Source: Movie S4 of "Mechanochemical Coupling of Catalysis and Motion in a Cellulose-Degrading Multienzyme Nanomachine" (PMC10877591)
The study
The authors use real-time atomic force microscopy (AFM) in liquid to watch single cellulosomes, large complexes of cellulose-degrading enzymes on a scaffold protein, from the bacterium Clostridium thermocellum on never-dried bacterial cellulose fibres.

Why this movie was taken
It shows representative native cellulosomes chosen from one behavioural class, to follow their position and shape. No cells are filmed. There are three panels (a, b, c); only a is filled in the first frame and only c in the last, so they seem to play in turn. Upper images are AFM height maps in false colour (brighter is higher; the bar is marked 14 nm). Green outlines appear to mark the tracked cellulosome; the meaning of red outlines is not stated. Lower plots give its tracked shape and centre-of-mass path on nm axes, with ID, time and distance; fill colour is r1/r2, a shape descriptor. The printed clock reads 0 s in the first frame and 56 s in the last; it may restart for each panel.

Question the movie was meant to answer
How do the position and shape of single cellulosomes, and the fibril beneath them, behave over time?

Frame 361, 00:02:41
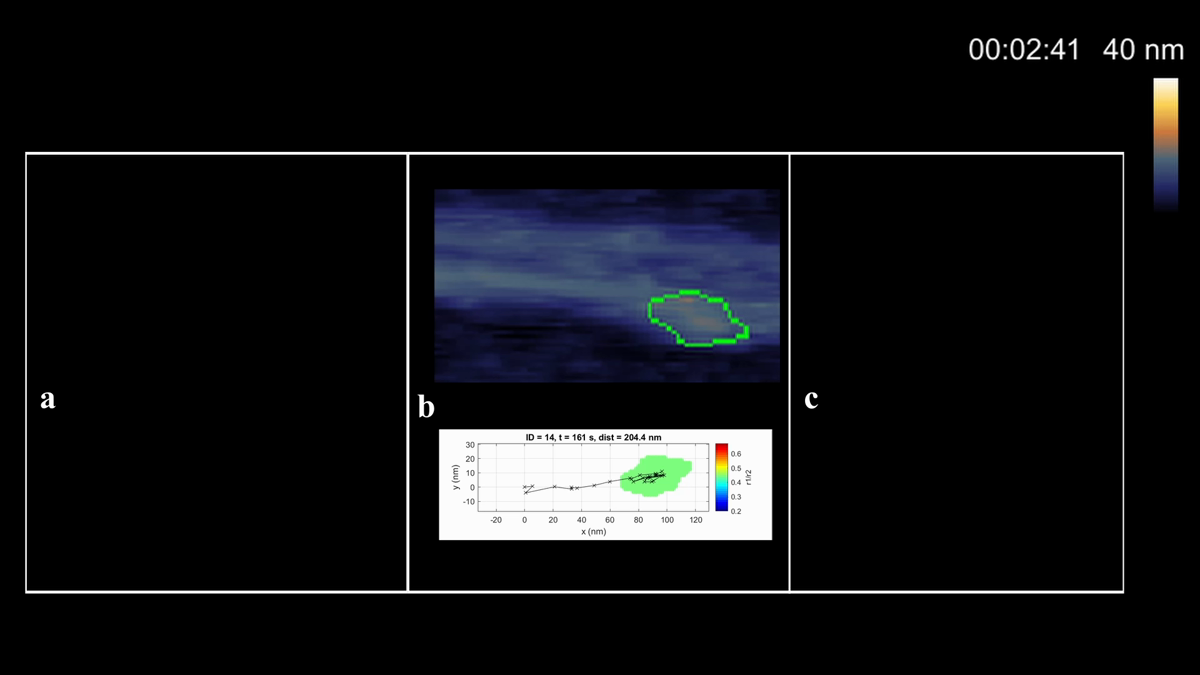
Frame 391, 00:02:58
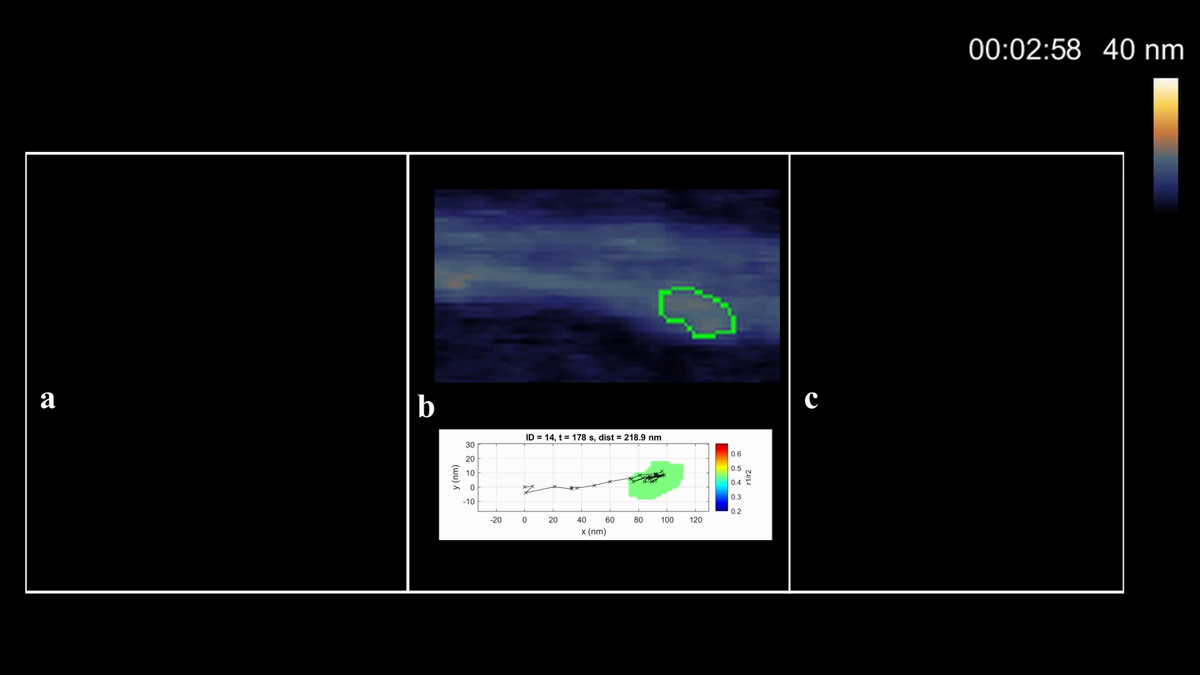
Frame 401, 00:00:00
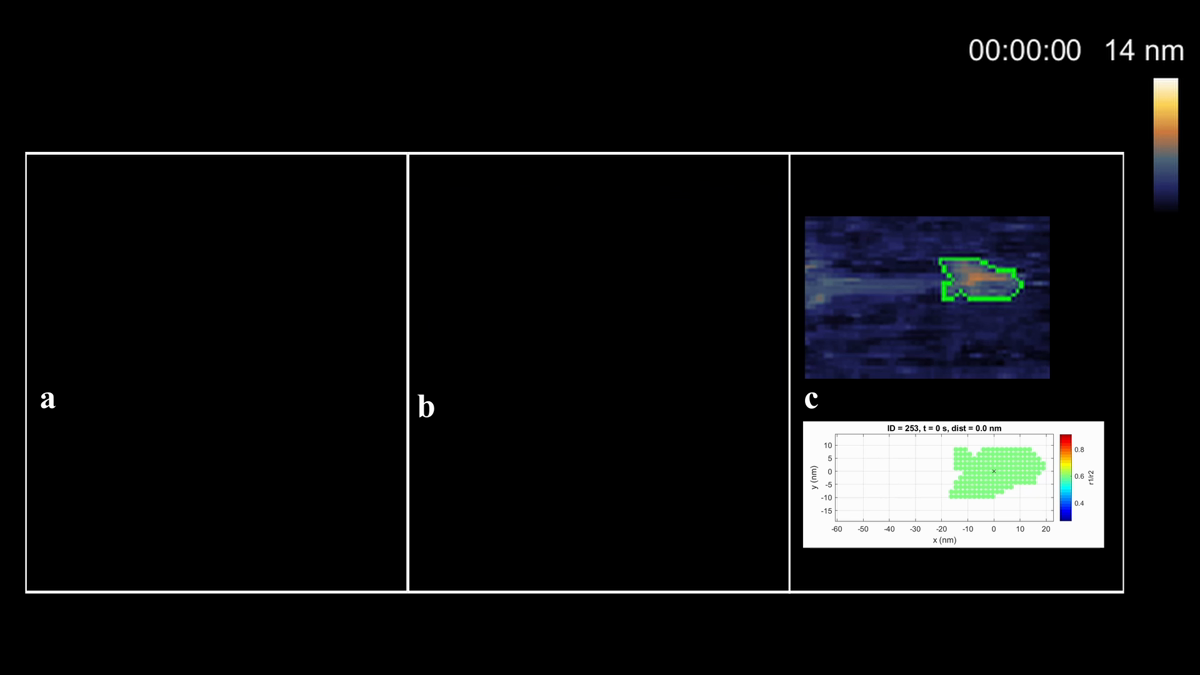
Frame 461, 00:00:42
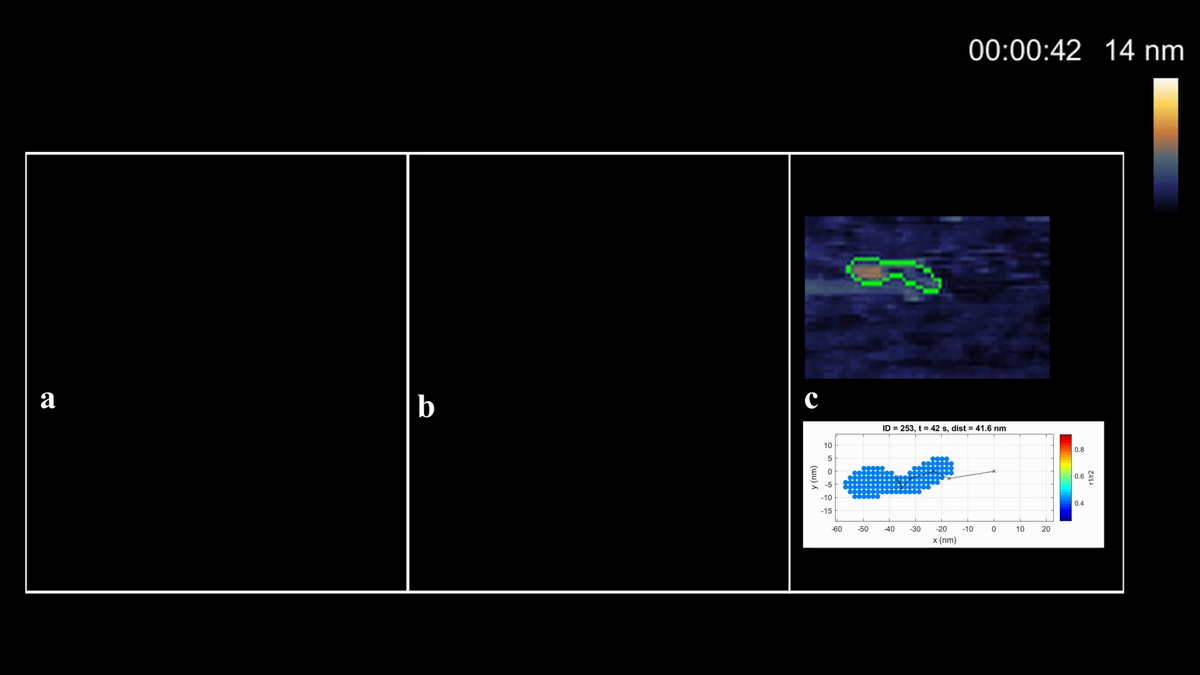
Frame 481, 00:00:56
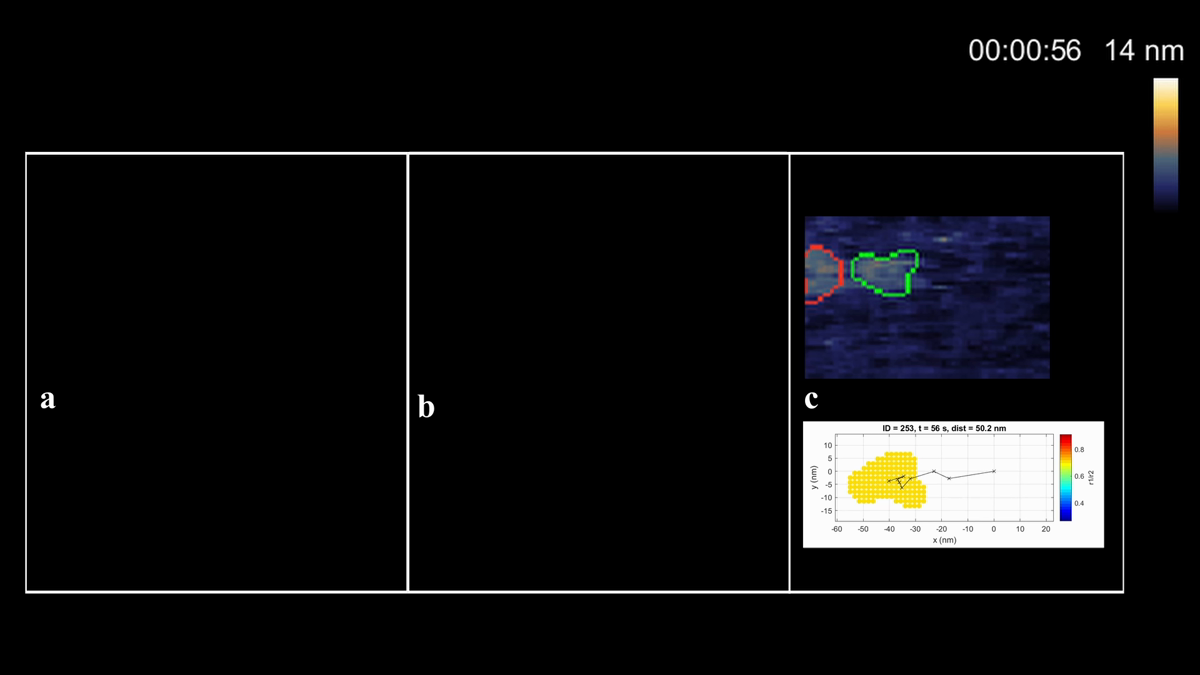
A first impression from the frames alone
The third cellulosome appears to shrink as a separate low body appears on its vacated site: possible shedding or splitting of one complex. Seen: by eye from the plotted shapes, the tracked footprint falls from about 600 nm2 at 0-7 s to roughly 450 at 14 s and 330 at 21 s. At 14 s a low, elongated, separately outlined body lies directly behind it, where much of the surface was bare at 7 s. That body breaks into faint patches and is nearly gone by 42 s. Inference: earlier notes treated the trailing body alone; the matching loss of footprint makes division or shedding of subunits more plausible than chance arrival. Cohesin-dockerin assemblies are known to be very stable, and native preparations can contain larger aggregates, so an aggregate splitting is easier to accept than one scaffoldin losing enzymes. If real, one tracked object could seed several.

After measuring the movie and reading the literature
Low body behind a shrinking complex, cause unresolved
In one of three tracked enzyme complexes the footprint about halves as a low body appears behind it; the heights cannot decide between a loose piece of digested fibre, which I favour, and a part shed by the complex.

The cause is not settled: no channel in this movie identifies protein or cellulose, and the volume test gives mixed answers. What is seen is one event in 1 of 3 tracks.

A cellulosome moves along a thin cellulose fibril. Its plotted footprint is 557, 616, 456 and 304 nm2 at 0, 7, 14 and 21 s. A segmentation that ignores the hand-drawn outlines also falls, from 262 to 123 nm2. The 7-21 s ratio, 0.49, is below all 5 two-step ratios in panel a and all 31 in panel b. At 14 s a body behind it averages 2.71 nm, where the surface was 0.69 nm at 7 s (null spread 0.25 nm). The observation holds, though the footprint partly recovers later.

Did the complex split? During the step in which the body appears, 7 to 14 s, loss and gain are compatible: 62 against 67 nm3 above 2 nm, or 81 against 117 within outlines. Raw outline volumes do not match (351 lost, 613 in the body), and over 0-21 s the loss above 2 nm, 313 nm3, exceeds the body. The decline also starts by 7 s, before the body is seen. Raw volume includes fibril, and the 2 nm base undercounts protein on graphite, so neither settles it.

I favour a loose, partly digested piece of fibril, at about 50%. The body lies in the fibril rows near fibril height, 2.0-3.1 nm against 2.0-2.6 nm ahead; the fibril signal reaches 100 nm at 14 s but ends at 53-59 nm from 21 s; later patches shift sideways. Earlier work describes attacked fibrils that become mobile and are removed by the tip (PMC8576811). Against this, the fibril rows were nearly empty at 7 s, and the body's peak, 4.7 nm, is above the fibril. Shedding (20%), a new arrival (15%) and artefact (15%) remain.

Late areas are unsafe. At 42 s the bright body is inside the green outline; at 49 s a bright body is outside it and the outline holds a dim remnant. IDs were assigned by clicking.

Panel a has an outlined body behind a mover that does not shrink (489-806 nm2), but it is barely above its site, so it is a weak comparison. The other movies were not measured for this.

The paper, in the parts and figures read, reports shape change and fibril removal, not splitting. Raw height and phase data, or labelled enzymes, would decide.

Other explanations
1. Splitting or shedding (about 20%). For: over 7 to 14 s, when the body appears, the tracked object loses 62 nm3 above 2 nm and the rear body has 67 (fixed segmentation); within outlines the figures are 81 lost and 117 gained. Raw volume beyond x=43 nm is 2045, 1708, 1826 nm3 at 0, 7, 14 s. Against: raw outline volume loses 351 but the body has 613 nm3; over 0 to 21 s the loss above 2 nm is 313 against 67-117; the tracked decline begins before the body appears; raw volume falls to 1041 at 21 s. The 2 nm base suits fibril and undercounts protein on graphite, so none of these is decisive.
2. Newly landed complex or loose protein (about 15%). For: strong in one scan only; 30% of cellulosomes stay for less than one image interval (paper). Against: low, long, aligned with the fibril.
3. Outline, tip or line-scan artefact (about 15%). For: hand outlines, 7 s scans, area CV 0.18 (a), 0.19 (b), 0.26 (c). Against: panel c's 7-21 s ratio, 0.49, is below every two-step ratio in a (0 of 5, lowest 0.78) and b (0 of 31, lowest 0.63), though it is one case; the fixed-height fall does not use outlines.
Track identity: at 42 s the bright body (x=27.7 nm) is inside green; at 49 s a bright body (x=15.2 nm, 412 nm3) is outside it and green holds a dim remnant (73 nm3). A second object was ahead at x=4-15 nm from 0 s. Label error, takeover, or another split cannot be separated.

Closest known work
PMC8576811 (opened by keyword) is nearest: cellulosomes on bacterial cellulose by AFM; attacked fibrils become mobile and are removed by the tip. Same: mobile fibril pieces. Left as new: one tracked mover whose footprint halves as a trailing body appears, cause open.
PMC9442579 (opened by keyword): transient clusters of free fungal cellulases move together and disengage. Same: a moving multi-enzyme footprint that comes apart. Differs: not scaffolded.
PMC9210761 (listed only): deformability in solution.
Five searches listed no paper on a cellulosome splitting on cellulose, judged from titles and openings.

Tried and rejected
- My first draft said the heights do not balance. That was too strong: it holds over 0-21 s but not over 7-14 s, so it is narrowed here.
- First script failed on an import.
- First filled mask at 14 s was wrong (143 nm2, shared green/red border); redone with a split at x=61.8 nm.
- First areas for panels a and b were cropped; redone.
- Heights come from compressed false colour; outline pixels are interpolated. Raw volume includes fibril, and a 2 nm base undercounts protein on graphite.

